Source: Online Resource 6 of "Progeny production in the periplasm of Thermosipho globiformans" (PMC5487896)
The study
The authors follow the growth of T. globiformans MN14, an anaerobic, heat-loving, Gram-negative bacterium found as rods and as round spheroids. A spheroid is bounded by an outer membrane, with one or more cells inside; the space between the outer membrane and the cells is the periplasm. They combine high-temperature, phase-contrast, epifluorescence and electron microscopy.

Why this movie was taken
Large spheroids probably sink away from the coverslip in the high-temperature chamber, so late stages were sampled differently. Cells were batch-cultured for 16 h, taken from the bottom of the bottle without mixing, and stained with the Live/Dead BacLight kit, which labels nucleic acids (green here). There is one panel: the first frame is a grey transmitted-light view (probably phase contrast) with a 10 µm scale bar, and the last is green fluorescence. When the view switches, the frame interval and the temperature during filming are not stated. The identification rests on file number and staining; Online Resource 5 is a similar movie at 6 h.

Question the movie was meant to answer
What is visible inside a spheroid at this late stage, and how do its shape, brightness and any motion compare with the cells outside?

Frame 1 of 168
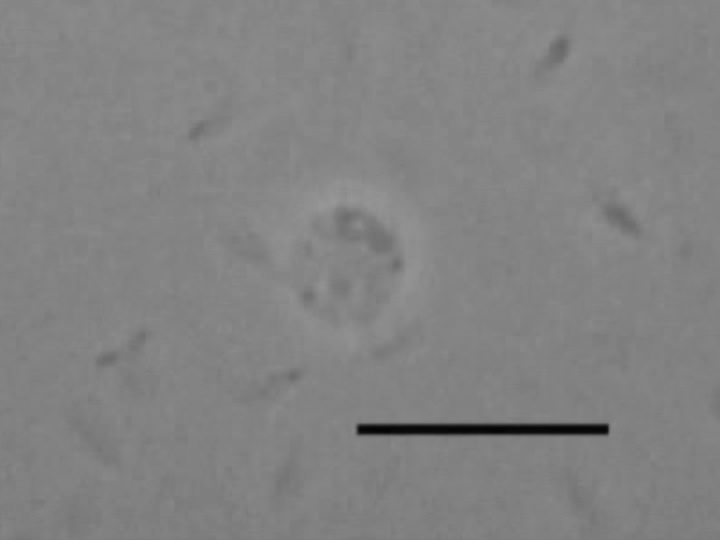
A Thermosipho spheroid is a shared outer-membrane envelope around one or more cells, each bounded by its own cytoplasmic membrane, with the enlarged periplasm filling the rest. Thermotogales are known for a loose outer sheath, the "toga", that can balloon away from the cell; a spheroid probably takes this to an extreme, with outer-membrane expansion outpacing the growth of the enclosed cells.

After 16 h of batch culture, this spheroid is still a closed, nearly round compartment about 4–5 µm across, so its envelope appears to be holding its shape. Its contents are uneven: phase-dense material forms a thick, lumpy arc against one side, a few small dense bodies lie near the rim and inside, and the remainder is pale. The arc could be cells pressed against the outer membrane, while the pale volume is probably dilute periplasm. The small bodies could be little cells, fragments or granules, or even material attached outside.

Free rods nearby, roughly 2 µm long, include one apparent end-to-end pair that may be dividing or newly divided; the fainter ones are likely out of focus. Nucleic-acid staining can test which bodies carry DNA or RNA, though dye signal alone won't prove viability. Motion cannot be judged from one frame.

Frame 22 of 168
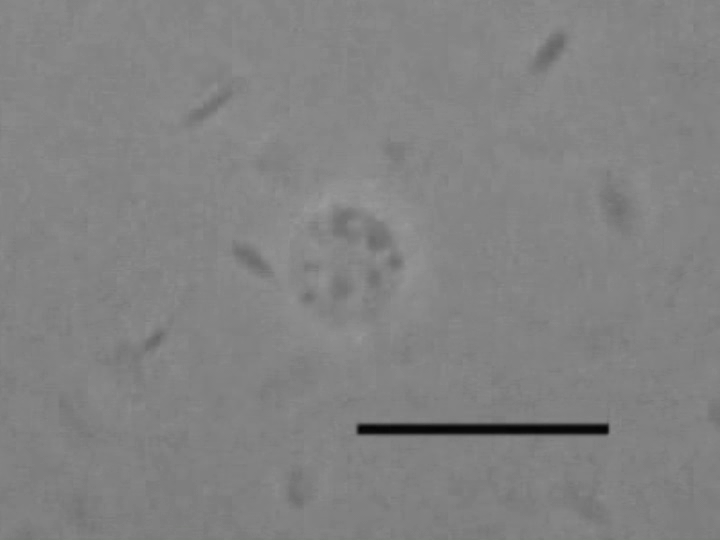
The spheroid's interior behaves like a fluid compartment with some parts free and others held. Small dense bodies in the pale region shift and come in and out of focus, and one is now distinct beneath the arc where little was visible before. The thick arc and several bodies near the rim keep their places. Because the arc stays comparably sharp throughout, refocusing alone is unlikely to explain this, so the mobile bodies are probably jostled thermally within a watery periplasm. The arc may be a larger cell mass wedged against or attached to the outer membrane. The envelope itself neither swells nor visibly deforms.

Outside, rods tilt, turn and change focus without sustained travel, which fits Brownian motion better than swimming. The rod beside the spheroid has come into focus but does not visibly join it. The end-to-end pair changes its angle like a hinged doublet before one partner blurs, so separation cannot be claimed.

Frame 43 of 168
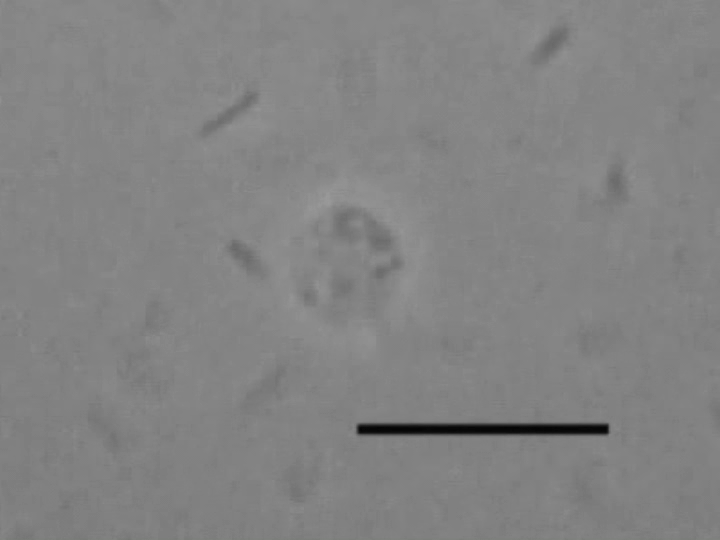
The spheroid's contents are rearranging only locally. The dense body beneath the arc shifts a few tenths of a micrometre toward its neighbour on the rim, and the two soon form a hooked shape that persists to the end of the interval. They may be touching or sticking together, but overlap at different depths would look the same, so fusion cannot be inferred. A faint body near the opposite rim fades, probably by leaving focus, while the arc, the larger central body and the lower rim body keep their places. My earlier picture of freely jostled bodies therefore needs narrowing: most look confined, perhaps by crowding or attachment to a membrane.

The outer membrane stays round and constant in size, with no sign of bursting or release of cells. Outside, one rod levels into focus, showing its full length of about 2.5 µm, while the former doublet's remaining partner shrinks to a spot, as if tipping end-on, then blurs. The rod beside the spheroid wobbles without attaching. These movements still fit thermal motion.

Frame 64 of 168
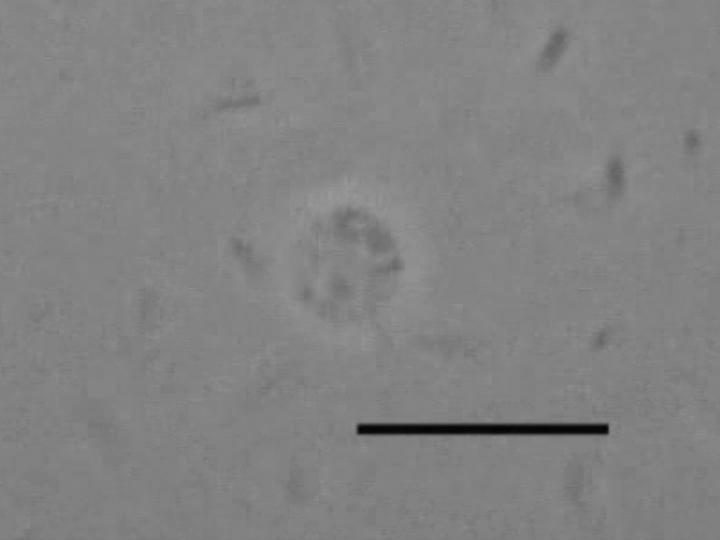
The spheroid keeps its internal architecture while small parts of its contents flex, which strengthens the case for partial attachment inside a fluid periplasm. The two bodies beneath the arc stay associated: their hook straightens into a short bar pointing inward, its outer end fixed at the rim while the inner end shifts and finally blurs. That pivoting suggests a tether to the outer membrane or a wedge against the arc, though a single small bent cell or fragment would look similar. Another small body sharpens briefly on the arc's far side, then fades, so some material probably still drifts through the focal plane. The central body briefly looks ring-like, but focus alone can produce that.

The arc and round envelope do not change, so there is no sign of growth, division or rupture here. Outside, the long rod first steepens, then swings nearly level and fades, while other small cells come into focus. These free cells turn far more than the arc does, as expected for unconfined Brownian motion.

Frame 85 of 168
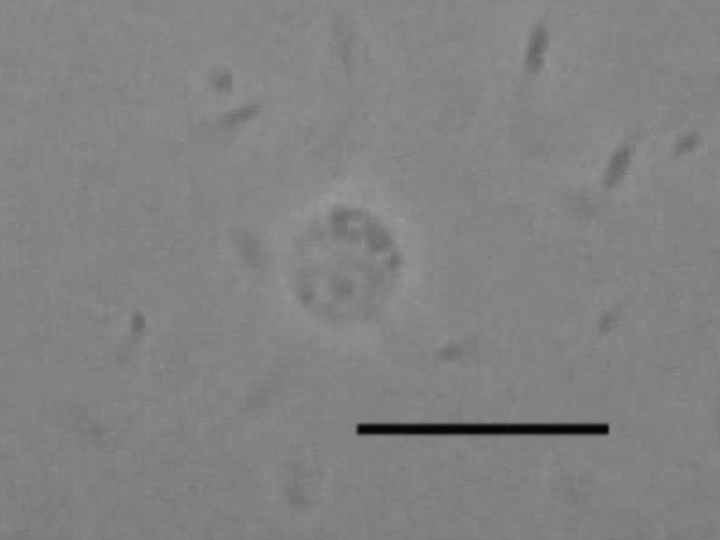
The spheroid's periplasm lets at least one small body drift, although most contents keep their places. A dense body on the arc's far side reappears close to where one faded before, then moves about 0.6 µm outward over roughly ten frames to the envelope beside the arc's far end, darkening as it goes. It stays there for several frames, then fades. The smooth path suggests one body carried through fluid and changing depth, perhaps within a pocket between arc and outer membrane, or on a loose tether. Whether it is the earlier body cannot be proved, because it is lost from view in between. The lower rim body also varies in darkness without leaving its position, and the bar beneath the arc now shows only its rim end, as if the inner part has tipped out of focus.

The arc, central body and round envelope persist, with no sign of division or rupture. Outside, free rods turn and tilt, and one shifts about 0.7 µm while rotating upright, still within what Brownian motion could produce. The rod beside the spheroid stays close but separate, so proximity alone gives no evidence of attachment.

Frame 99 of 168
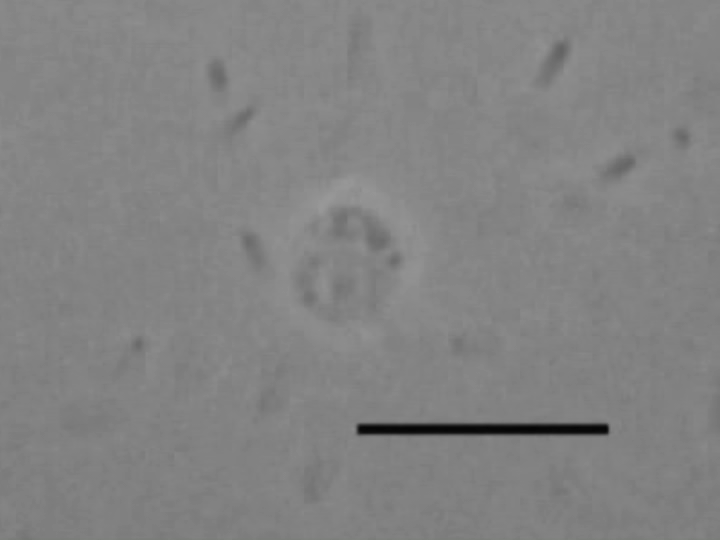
The spheroid still holds its main contents in place while smaller material near the envelope comes into view. The body at the rim beneath the arc stays put as a compact dot separated from the arc by a thin pale gap. This favours attachment to the outer membrane over wedging against the arc, although a link at another depth could be hidden. Along the opposite rim, extra small bodies appear above the persistent lower one late in the interval; the nearer one then edges about 0.3 µm toward the rim, while the central body keeps its place and contrast. Because the central body and arc do not change, a focus change of the whole view is an unlikely cause. Confined bodies bobbing up into focus would explain it, so new bodies need not have formed.

The arc and round envelope persist without visible growth or rupture. Outside, one rod swings from steep to shallow while its smaller neighbour shortens to a spot, probably tipping end-on; another spot lengthens into a short rod. The rod beside the spheroid sharpens but remains separate. Such uncoordinated turning, with little net travel, still fits Brownian motion.

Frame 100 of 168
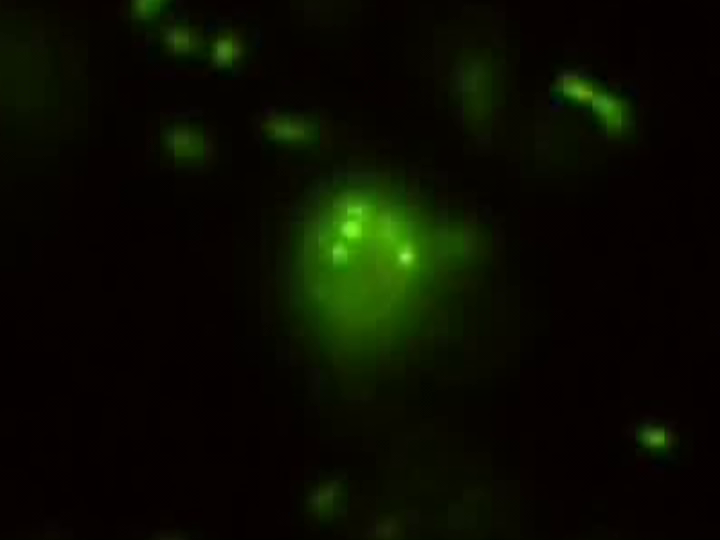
The spheroid carries nucleic acid in a few compact spots set in a broad weaker glow, now that the view reports dye instead of phase density. After allowing for a small shift between the views, one bright focus falls on the rim dot beneath the arc, so that dot is probably a small cell, or a fragment retaining DNA or RNA, rather than an inert granule. Two others lie at or beside the arc's far part and a third just inside it; these could be small cells or condensed nucleoids. The arc's thickest part is only moderately bright, the lower rim body has at most a faint spot and the central body none, so phase density alone does not predict nucleic acid.

The diffuse glow could come from out-of-focus cells, a thin layer of cytoplasm, unbound dye or nucleic acid leaked into the periplasm; its spread beyond the envelope is partly blur. Outside, rods stain along most of their length, including a bent end-to-end pair. The faint lateral extension may be a neighbouring rod. The unknown switching gap prevents tracking free cells, and staining does not establish viability.

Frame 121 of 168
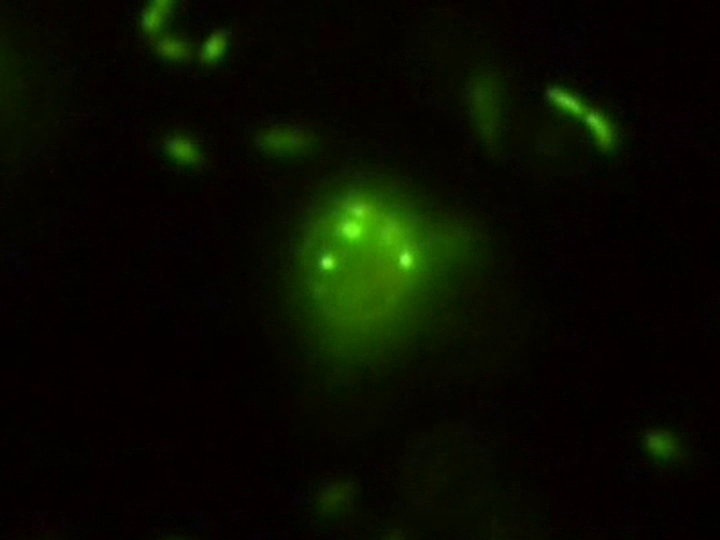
One of the nucleic-acid bodies moves on its own inside the spheroid, so it is not part of the dense arc. It starts close to the arc's far part, then shifts about 0.6 µm away from its brighter neighbour toward the opposite rim, in a few jumps because the recording repeats each image for several frames. A small cell or a DNA- or RNA-bearing fragment carried through fluid periplasm would do this; with so few separate images the path cannot distinguish drift from other movement. A second, much fainter body lies near the envelope beside it at first and is then lost, so more than one small body occupies this region. The bright focus by the arc, the rim focus and a faint spot at the lower rim body keep their spacing but turn together by about 4 degrees, which suggests they are carried by one structure, such as the envelope or a cell attached to it. The diffuse glow persists and the envelope stays whole.

Outside, the bent pair comes into focus as two evenly stained rods joined across a narrow dim gap, which fits separated nucleoids at a division site, though its progress cannot be judged. The lateral extension beside the spheroid fades while the rim stays put, favouring a neighbouring rod leaving focus over an envelope bulge.

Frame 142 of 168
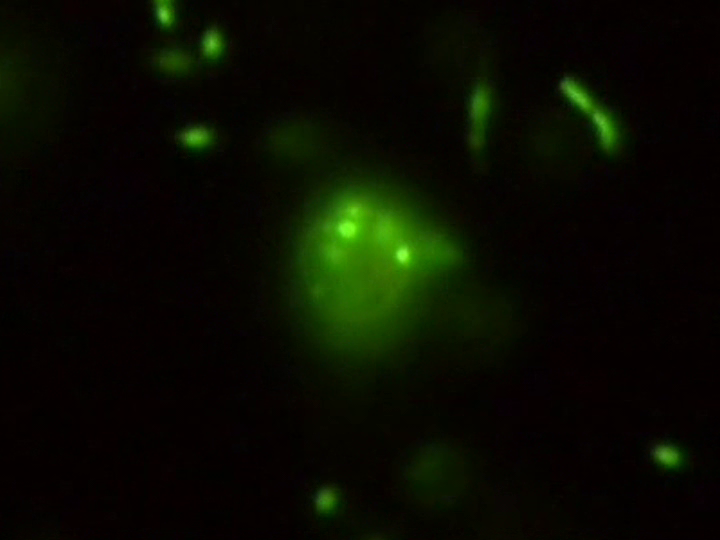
The mobile nucleic-acid body keeps moving in depth as well as sideways, which supports a small cell or fragment loose in fluid periplasm. It edges slightly farther from the arc, then in one step becomes a broad blurred spot, which shifts back by about 0.7 µm toward the arc and its bright neighbour in the remaining images. In that same step the bright paired foci and the rim focus move together by about 0.1–0.3 µm, turning some 4 degrees around the faint lower rim spot, while free cells shift in different directions. The fixed foci therefore rock as one unit inside or with the envelope, as expected if they are attached to a shared structure, and since they stay sharp, refocusing cannot explain the mobile body's blur. Lysis would also remove a sharp focus, but nothing shows that here.

Beside the rim body, the lateral extension sharpens into a tapered tip while the envelope stays round. This again favours a neighbouring rod tilting into focus, though a close-up contact or outer-membrane protrusion is not excluded.

Outside, rods change tilt abruptly and together because only a handful of separate images fill this interval, so no speeds can be read. The bent pair's partners shift together across their dim gap, so they are still linked and show no completed separation.

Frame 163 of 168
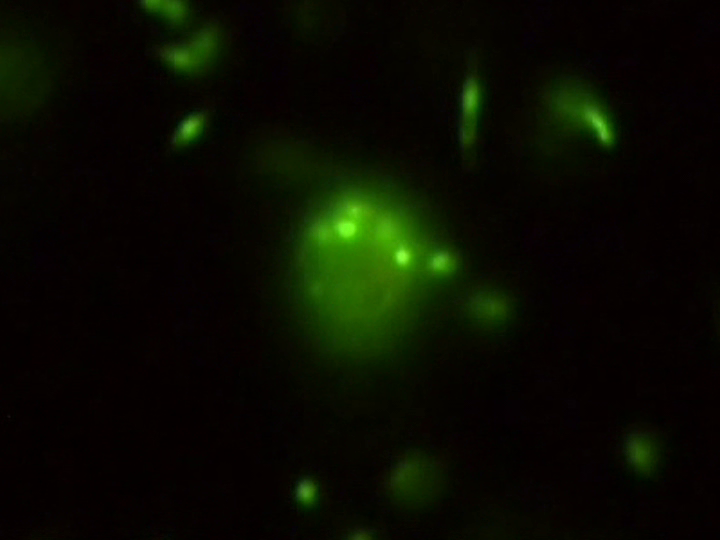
The lateral extension resolves into a small nucleic-acid-bearing body just outside the spheroid, about 1.4 µm from the rim focus and separated from it by a dim gap. This fits a neighbouring rod tipping nearly end-on and weakens the protrusion reading. It then stays close while wobbling by a few tenths of a micrometre, so a loose tether to the outer membrane is possible, but simple proximity would look the same. Another free cell farther out comes into focus later.

Inside, the paired foci and the rim body hold their places to within about 0.2 µm, again suggesting attachment or wedging. The blurred spot that may be the mobile body fades, and a different spot brightens nearer the envelope beside the arc. If they are the same, the body has drifted about 0.6–0.9 µm, within what thermal motion in fluid periplasm could do. However, a second faint body lay close to this place when the fluorescence began, so the new spot may be that one instead. The diffuse glow and round envelope persist, with no sign of lysis or release.

In the bent pair, one partner tips out of focus over a few images while the other stays sharp. The two still appear joined, so the link probably flexes; separation is not shown.

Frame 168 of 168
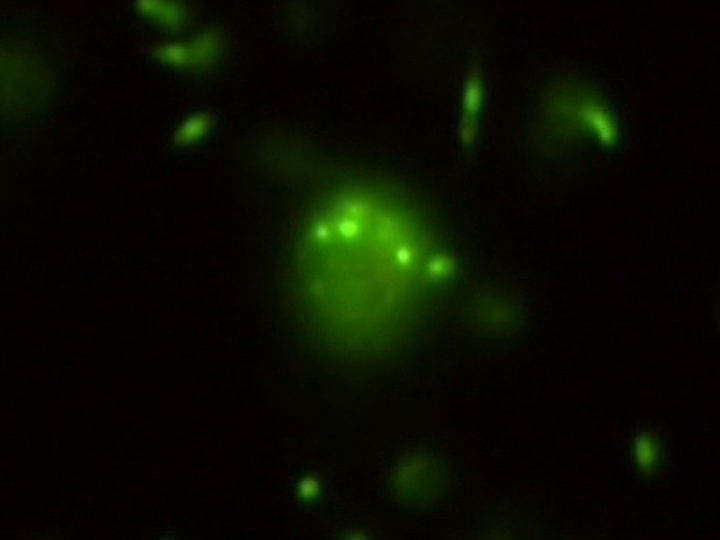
The spheroid still holds a loose nucleic-acid body that can come back into sharp focus. The faint spot beside the arc, near the envelope, sharpens into a compact focus about 1 µm from its brighter neighbour. If it is the body that moved earlier, it has kept its DNA or RNA and has not lysed; it may instead be the fainter second body first seen near this place, in which case the fate of the mobile one is unknown. Either way, a small cell or fragment bobbing in fluid periplasm would look like this. The paired foci and the rim body stay in place, again pointing to attachment or wedging. All these changes come in one step after several repeated images, so no speed can be read from them, and earlier abrupt shifts have the same cause.

Outside, the body by the rim shifts slightly but stays separate, the cell beyond it fades and a distant one sharpens; the bent pair still looks joined. At this late stage the spheroid ends as an intact compartment, with compact foci in a diffuse glow, whereas free rods stain along their length and turn more freely. No release is seen, and viability remains unresolved.

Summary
A Thermosipho spheroid shares one outer membrane around its contents, with an enlarged periplasm between. This one, sampled at 16 h, stayed closed, nearly round and about 4–5 µm across. Filming intervals are unknown, and the fluorescence part holds only about a dozen separate images, so speeds cannot be read.

In transmitted light (frames 1–99), a dense arc and several bodies kept their places while small parts flexed, faded or sharpened, and one small body drifted about 0.6 µm to the envelope at the arc's far end (68–79). In the nucleic-acid view (frames 100–168), a few compact foci lay within a diffuse glow. The bright foci by the arc, the rim focus and a faint spot at the lower rim body kept their spacing and rocked together by about 4 degrees. Another focus shifted about 0.6 µm by frame 121 and blurred at 129; a spot beside the arc, perhaps that body or a second fainter one, was sharp at 168. Loose cells or fragments in fluid periplasm, with others attached or wedged, would explain this.

Free rods turned and tilted as expected for Brownian motion. I saw no division completed, rupture or release.

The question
The movie answers partly. Frames 1–99 show a spheroid containing a dense arc and small bodies, mostly confined; frames 100–168 show compact nucleic-acid foci, some under 1 µm, in a diffuse glow. The spheroid is round and barely moves, whereas outside cells are mostly rods that turn and tilt freely (64, 99). Its foci are bright and compact, brighter than in-focus rods, which stain along much of their length (142); end-on rods also look like spots. At least one internal focus moves locally (101–129). The authors' captions for companion movies at earlier stages call bodies in the periplasm "progenies", and the small foci here resemble the small moving spots in the 6 h movie. This movie does not establish whether the foci are whole cells, fragments or nucleoids, whether they are alive, or how they arose.

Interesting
First, the spheroid glows between its foci (100–168). Nucleic acid may have leaked from lysed cells into the periplasm, though out-of-focus cells or unbound dye could contribute. Confidence is low. Confocal sections, with DNase and RNase applied after gentle envelope opening, would test it.

Second, the arc's thickest part stains only about as strongly as a free rod, part of that from the glow, whereas the small rim body is much brighter (99, 100). In the companion 6 h spheroid the dense crescent is instead the brightest part. The arc may have lost nucleic acid with age, be a degenerating cell or be folded membrane, though two spheroids cannot show a trend. The mismatch is fairly certain, since the rim bodies line up between views; its meaning is not. Simultaneous phase and DNA imaging with membrane dye, then correlative electron microscopy, could distinguish these.

Third, some foci rock together as one unit while another moves independently (101–136). Small cells or fragments may be tethered to the outer membrane or wedged by the arc. Differing mobility is moderately secure, tethering speculative. Timed three-dimensional tracking would measure confinement, and electron tomography could reveal links.

